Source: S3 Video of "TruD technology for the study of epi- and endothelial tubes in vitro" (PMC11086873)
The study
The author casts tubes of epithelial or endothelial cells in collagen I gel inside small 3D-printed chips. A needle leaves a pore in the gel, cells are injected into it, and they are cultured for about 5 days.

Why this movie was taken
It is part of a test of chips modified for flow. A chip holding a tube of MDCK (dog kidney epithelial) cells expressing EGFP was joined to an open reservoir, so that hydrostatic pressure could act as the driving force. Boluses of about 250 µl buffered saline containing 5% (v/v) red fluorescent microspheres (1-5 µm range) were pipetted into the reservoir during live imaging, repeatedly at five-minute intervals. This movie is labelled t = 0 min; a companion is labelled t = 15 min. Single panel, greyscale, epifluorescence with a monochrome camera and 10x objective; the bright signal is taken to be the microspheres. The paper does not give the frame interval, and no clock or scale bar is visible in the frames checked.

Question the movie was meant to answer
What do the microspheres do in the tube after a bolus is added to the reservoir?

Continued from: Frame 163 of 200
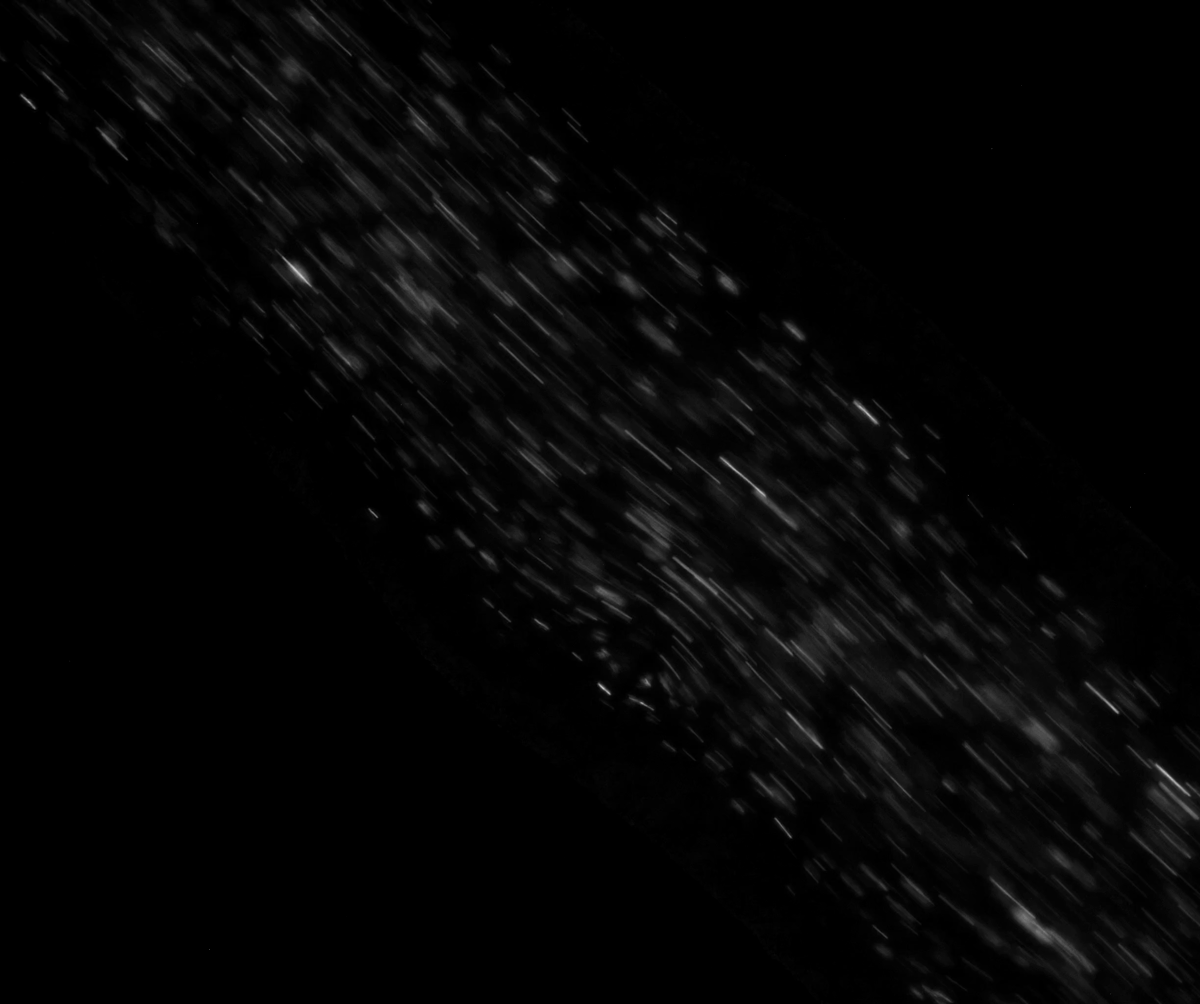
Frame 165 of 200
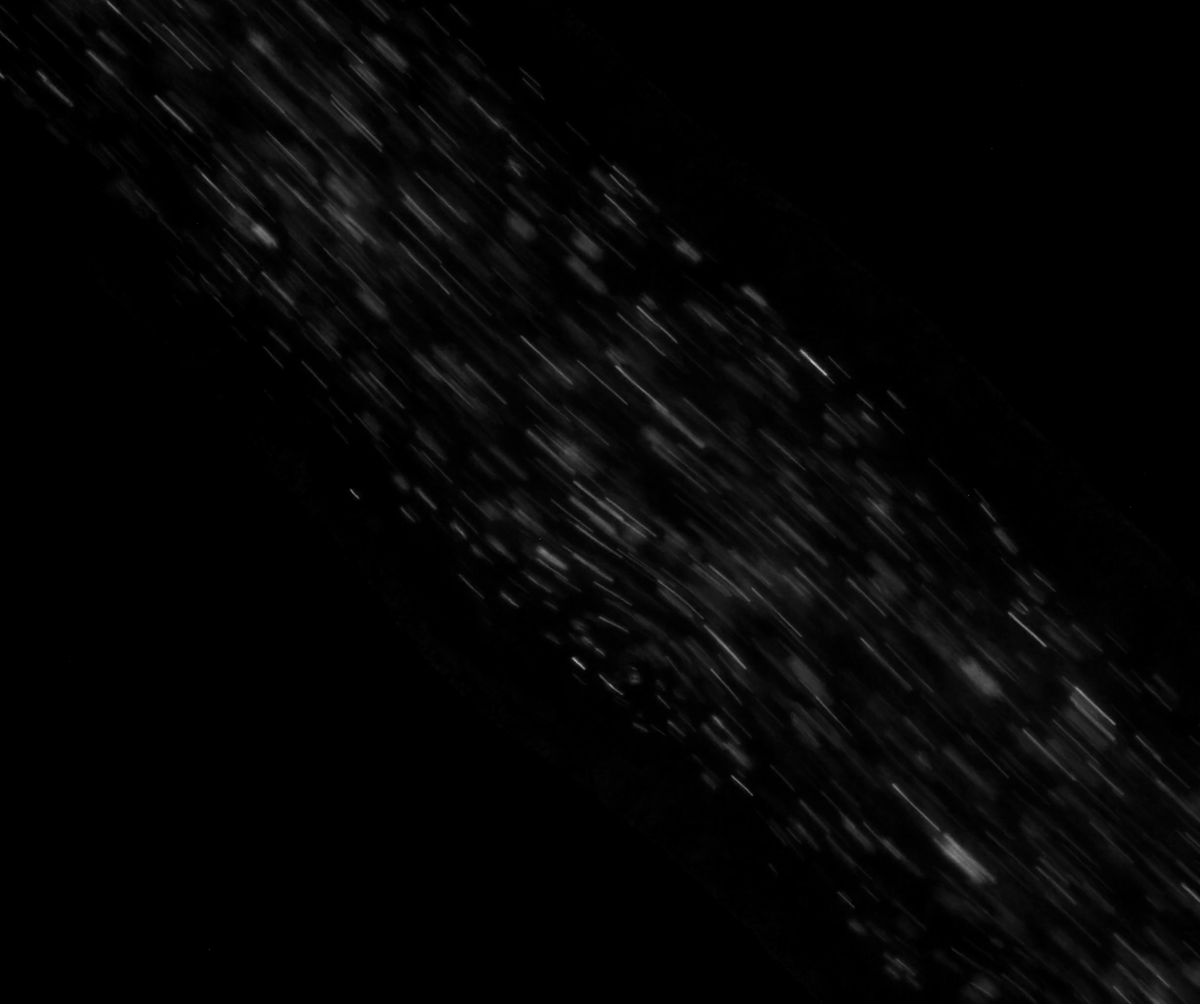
The tubule's throughflow remains one-way, with the small pulsation continuing. In the second step, fast and slow beads alike cover about 10–15% more distance than in the first, in lanes from one wall to the other. This repeats the brief shared gains seen before and is not evidence of a lasting rise in pressure head.

The lumen keeps stretching the bolus. Near the upstream end, a sharp bead that overlapped a hazy clump moves roughly 1.4 times as far and is almost clear of it, probably because it rides in a faster layer.

Beside the bulge, the outer pair still drifts at about a quarter of mid-stream speed, while a dot nearer the main stream covers about half that distance. This modestly supports flow dividing around an obstruction, though depth differences remain possible.

Farther downstream, a lone bead outside the main stream advances evenly at about one fifth of mid-stream speed. It is therefore probably carried in slow luminal fluid near the epithelium rather than trapped in gel.

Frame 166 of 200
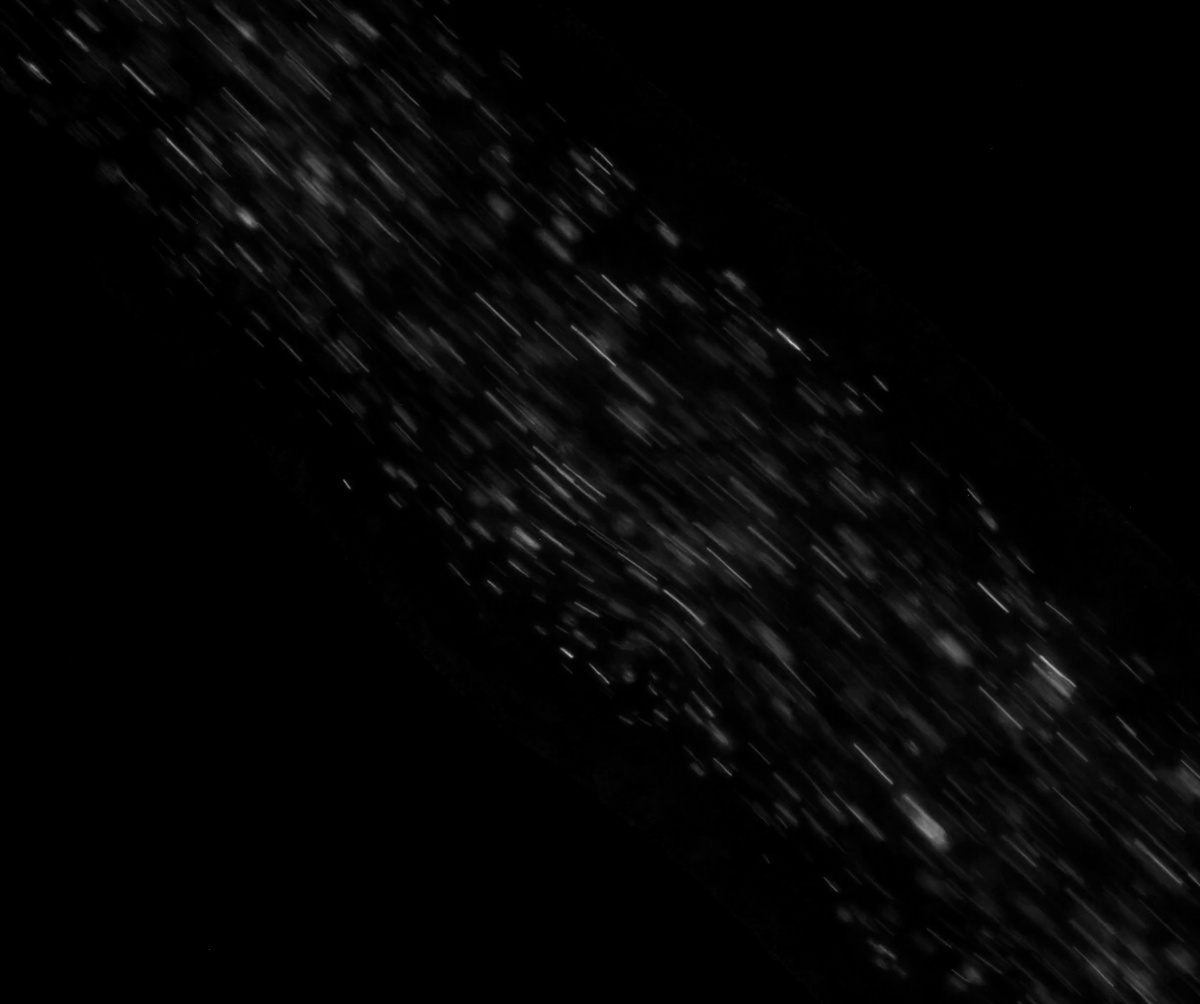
The tubule is still perfused in the same direction, and its slow wall fluid appears to divide around an obstruction beside the bulge. Just upstream of the nearly stalled inner dot, two small beads travel at about a fifth of mid-stream speed and veer outward, away from the lumen axis. Beads farther along that outer edge run nearly parallel to the axis again, while tracks on the main-stream side arch past the dot. This strengthens the divided-flow reading more than speed differences could, although a lump on the lumen's floor or roof could deflect the layers similarly. The MDCK cells around it would then experience shear differing in direction as well as strength.

Streaks and steps shorten by roughly 15% in fast and slow layers alike. Total bead light does not fall, so a shorter exposure is unlikely and a brief dip in flow explains it, the low point of the small recurring pulsation; one step gives no evidence of lasting pressure loss. No bead visibly sticks or enters the gel.

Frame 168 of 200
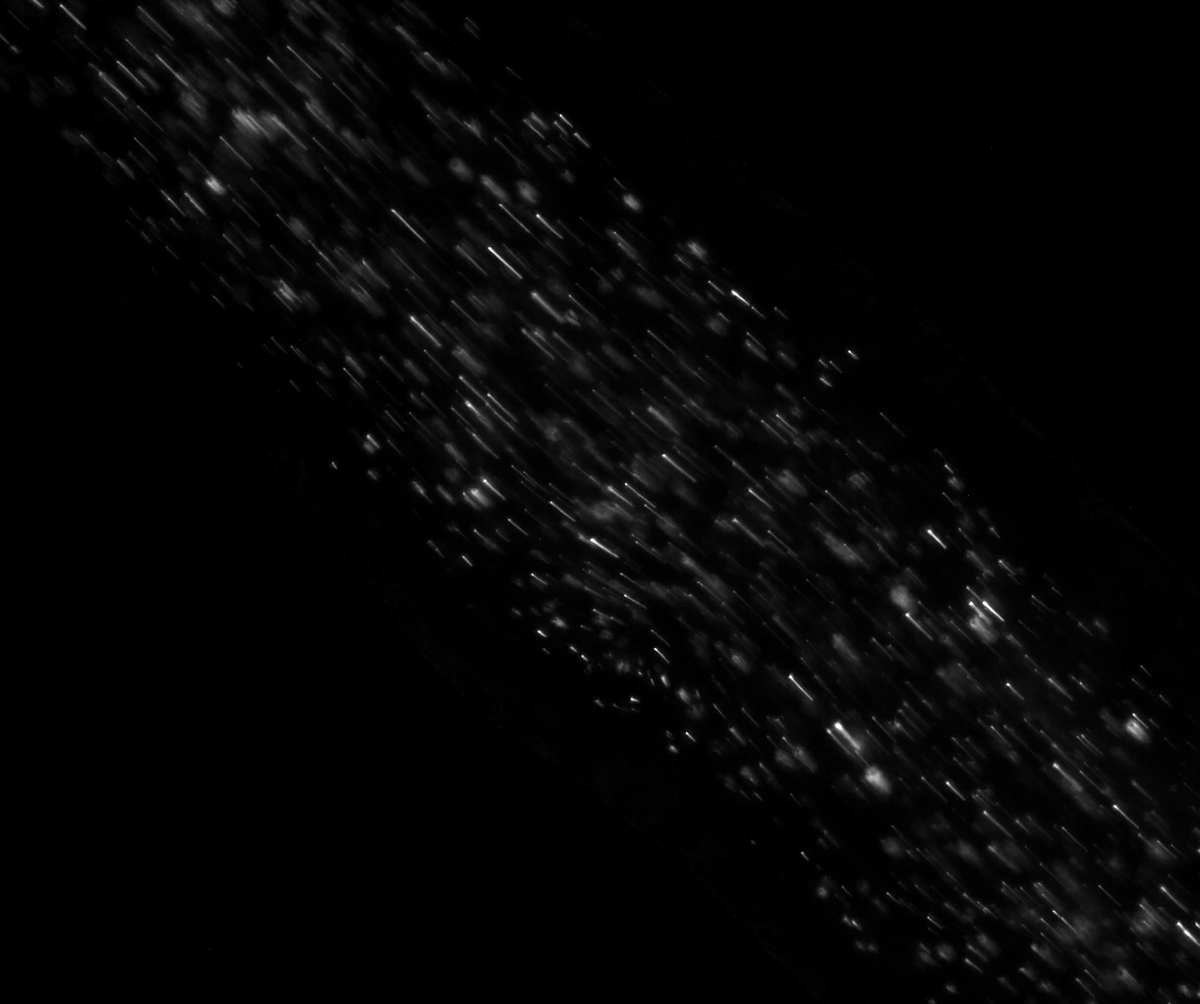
The tubule's throughflow appears to brake sharply, across the whole lumen at once. Between frames 166 and 167, beads keep advancing and their streaks regain length, so the dip just noted was brief. In frame 168, traced streaks start where they ended before but run only about half as far, and most finish in a bright dot at the leading end, suggesting that beads slowed or paused late in the exposure.

Fast, wall and recess beads change together, which points to interrupted driving pressure rather than local blockage at the bulge. Gradual equalisation should be slower, and had so far cost the flow little more than a third since frame 118; a reservoir disturbance or sudden outlet resistance is possible. Viscous fluid in so small a lumen would respond almost immediately, briefly relieving shear on the epithelium.

Total bead light is unchanged, so a change of exposure or illumination is unlikely, and the braking resembles the real pauses of frames 105–116. No reversal or entry into gel is visible; lasting arrest is unproven.

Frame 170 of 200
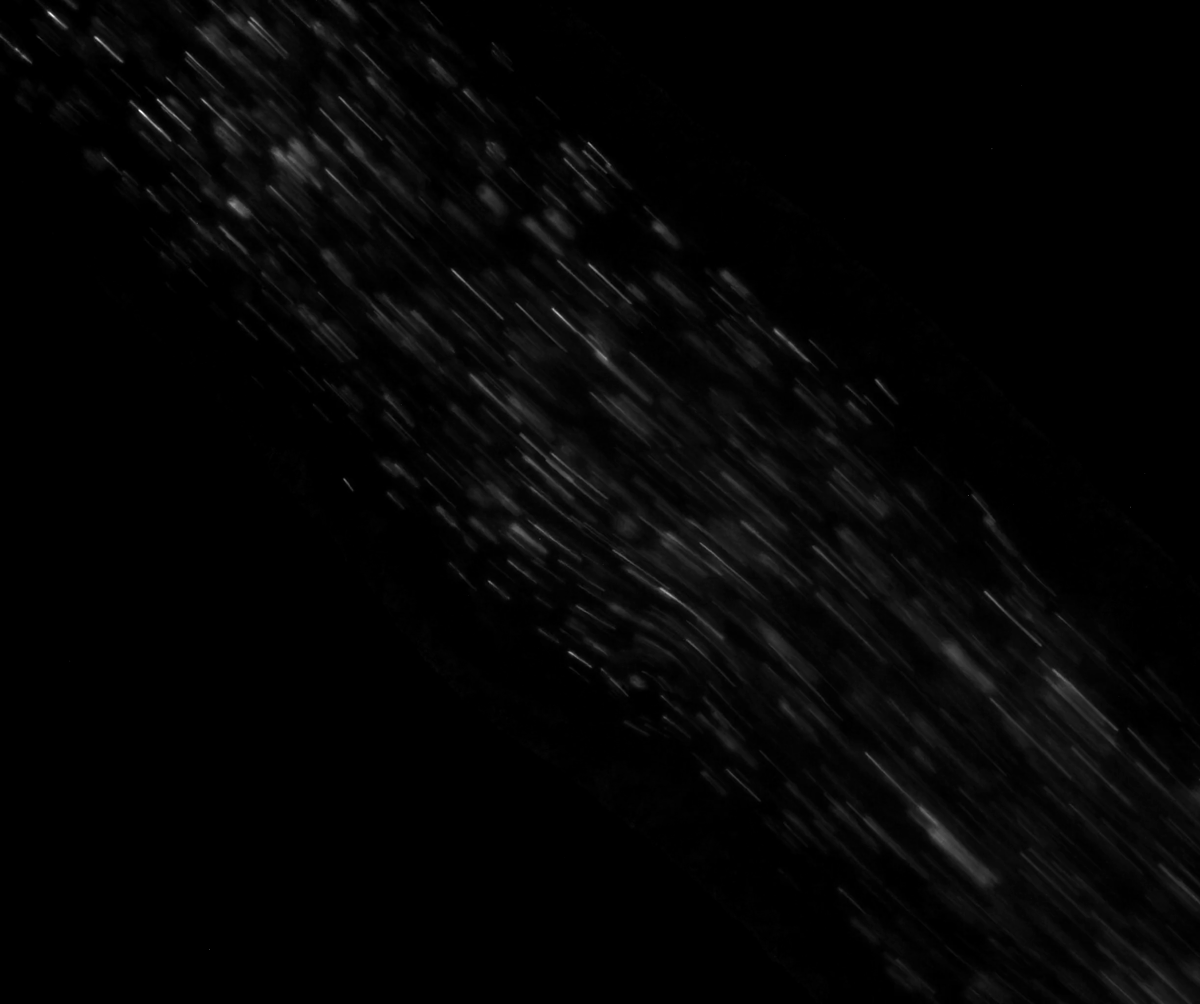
The tubule's flow has reversed. Frame 168 caught the turning point: bright dots at the leading ends of its short tracks become the starting points of long tracks running back the other way, and the next tracks continue in that new direction. This braking was therefore real and the start of a reversal, not an exposure artefact.

Central, near-wall and bulge-side beads all turn within about one frame, so the pressure difference across the whole tube has changed sign. Simple equalisation would only fade toward zero. A new bolus at the former outlet end, or pipetting suction or slosh at the former inlet, could do it; recoil of the compliant gel is less likely. Several fast beads cover roughly 10% less in the second step, too little to show a trend.

Tracks still arch around the bulge, as expected of viscous flow past a fixed obstacle. Shear on the MDCK cells should reverse too, while the recess remains slow. No bead visibly enters the gel.

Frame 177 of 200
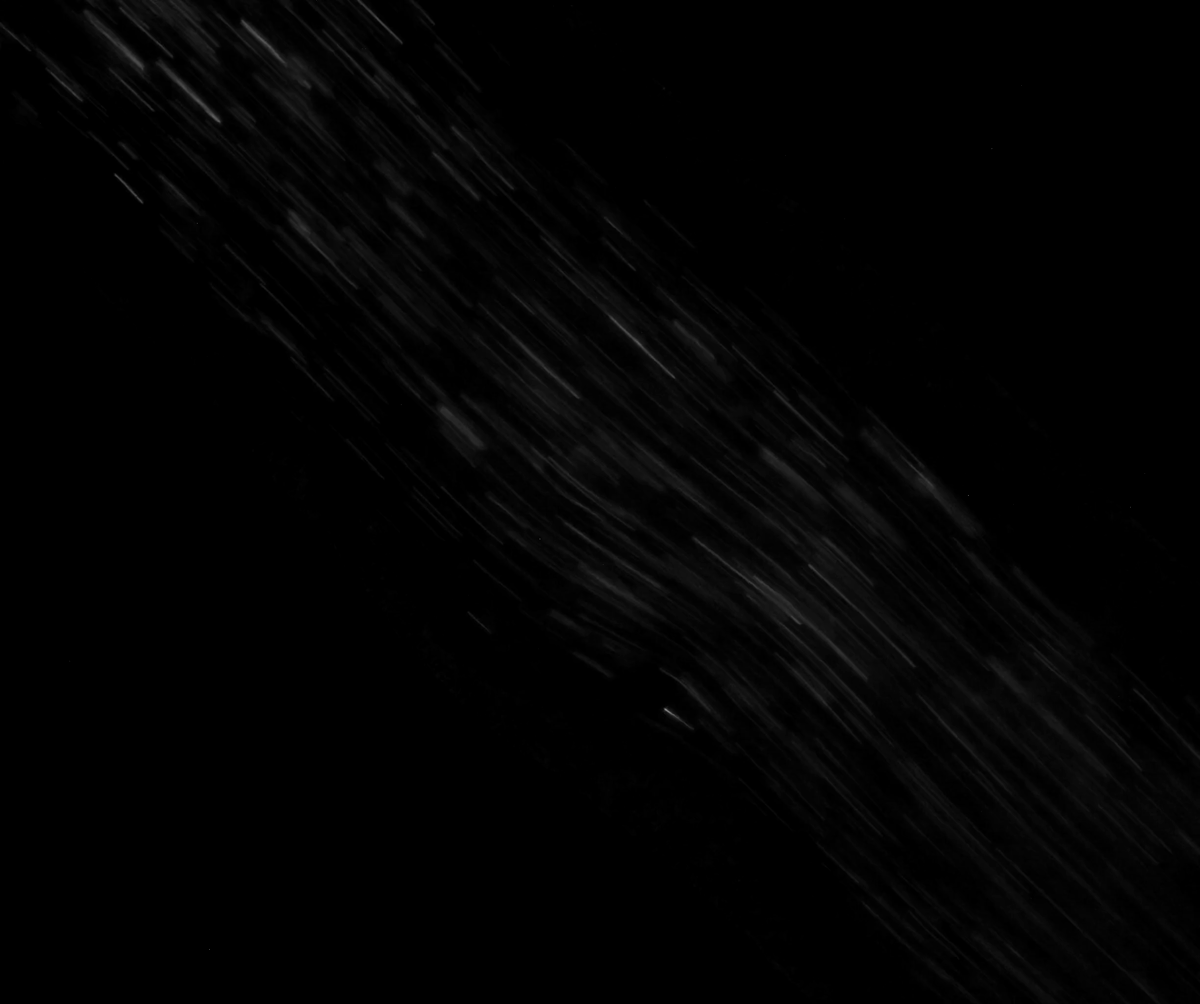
The tubule's reversed flow is sustained and has strengthened, so the pressure difference driving it probably grew after changing sign. A hazy wall clump keeps moving in the new direction with steps that roughly double, then level off over the last frames. Clumps along the opposite wall lengthen their early steps by about a quarter, and wall streaks grow longer. Slosh should fade, so a head applied at the new inlet is likelier, as if fluid were added there or the former inlet lowered.

The reversed stream carries progressively fewer beads: total bead light halves by frame 177, more than faster motion would explain. Bead-poor fluid from the far end is therefore diluting the bolus, which argues against a second bead-rich bolus entering there.

Fluid also moves faster downstream of the bulge than near the inlet, up to nearly twofold in some frames, although forward flow was even along the tube. Fluid may be joining the lumen on the way, from recoiling gel or by seepage; depth differences could contribute.

Beside the bulge, streaks arch along one side of a dark, bead-poor core while a slow bead passes along the other. This strengthens the obstruction reading. Shear on the MDCK cells should rise with flow, though no cell response is visible.

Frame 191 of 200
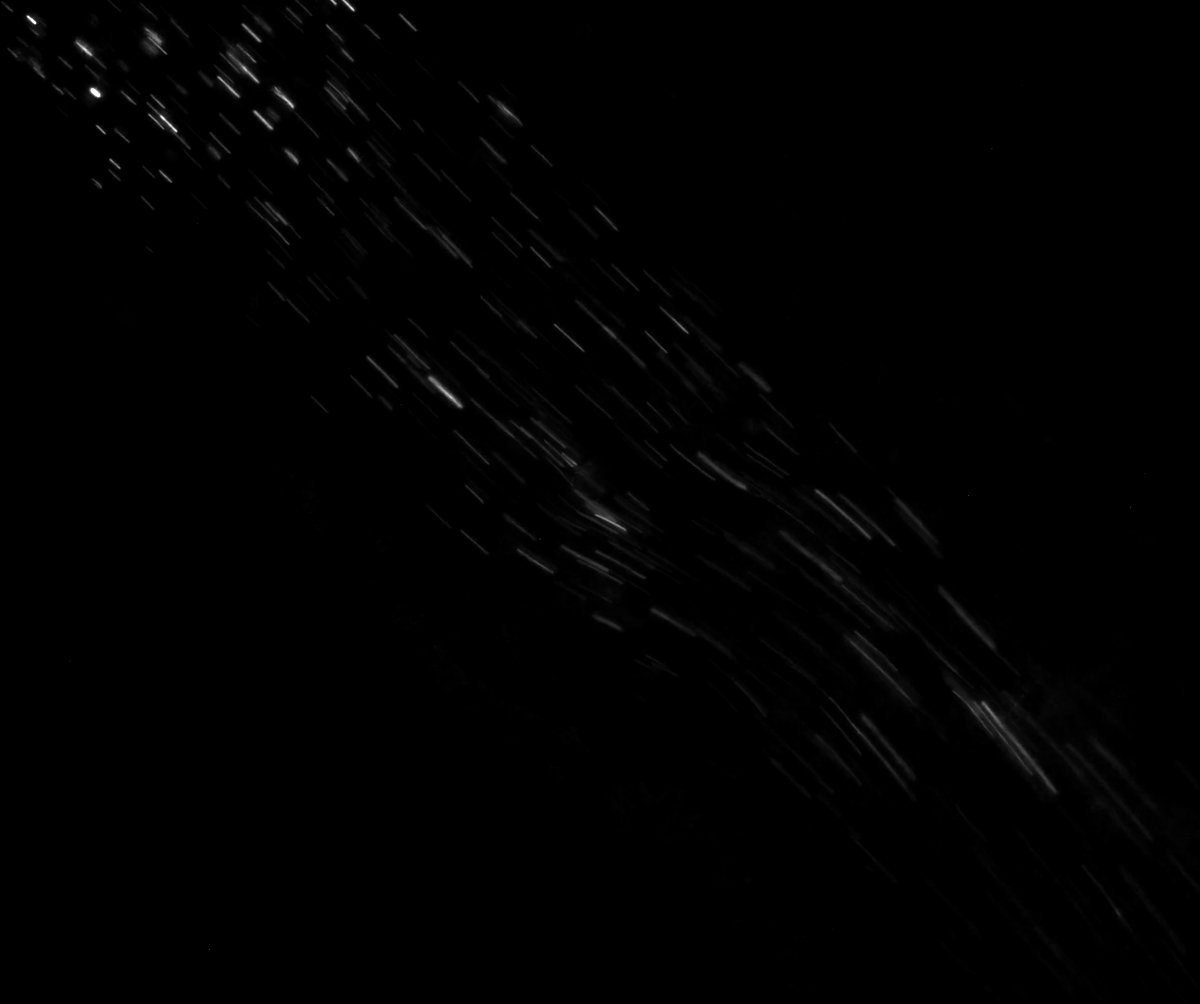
The tubule's reversed perfusion is failing, first at its inlet end. Beads near the inlet slow about fourfold between frames 180 and 191, while those beyond the bulge slow only about twofold. A bright bead crossing from near the inlet to beyond the bulge does not show this decline, speeding up slightly before levelling off, because it travels into the faster downstream stretch. A very slow bright bead at the inlet shortens its steps directly. The driving pressure is therefore falling.

Inlet tracks are short right across the visible width, mid-stream included, while longer tracks persist downstream. More fluid is thus leaving this segment than entering it. A compliant gel squeezing its lumen back toward resting volume, or seepage through the wall, could supply the difference; no wall movement is resolved.

The stream is also still thinning. Total bead light falls to less than half its frame-177 value although the beads are slower, so this is dilution. Bead-poor fluid has entered from the new inlet, most likely from beyond the far end of the tube.

Tracks still bend around the bulge, and no bead visibly enters the gel. Shear on the MDCK cells should now be weakest near the inlet.

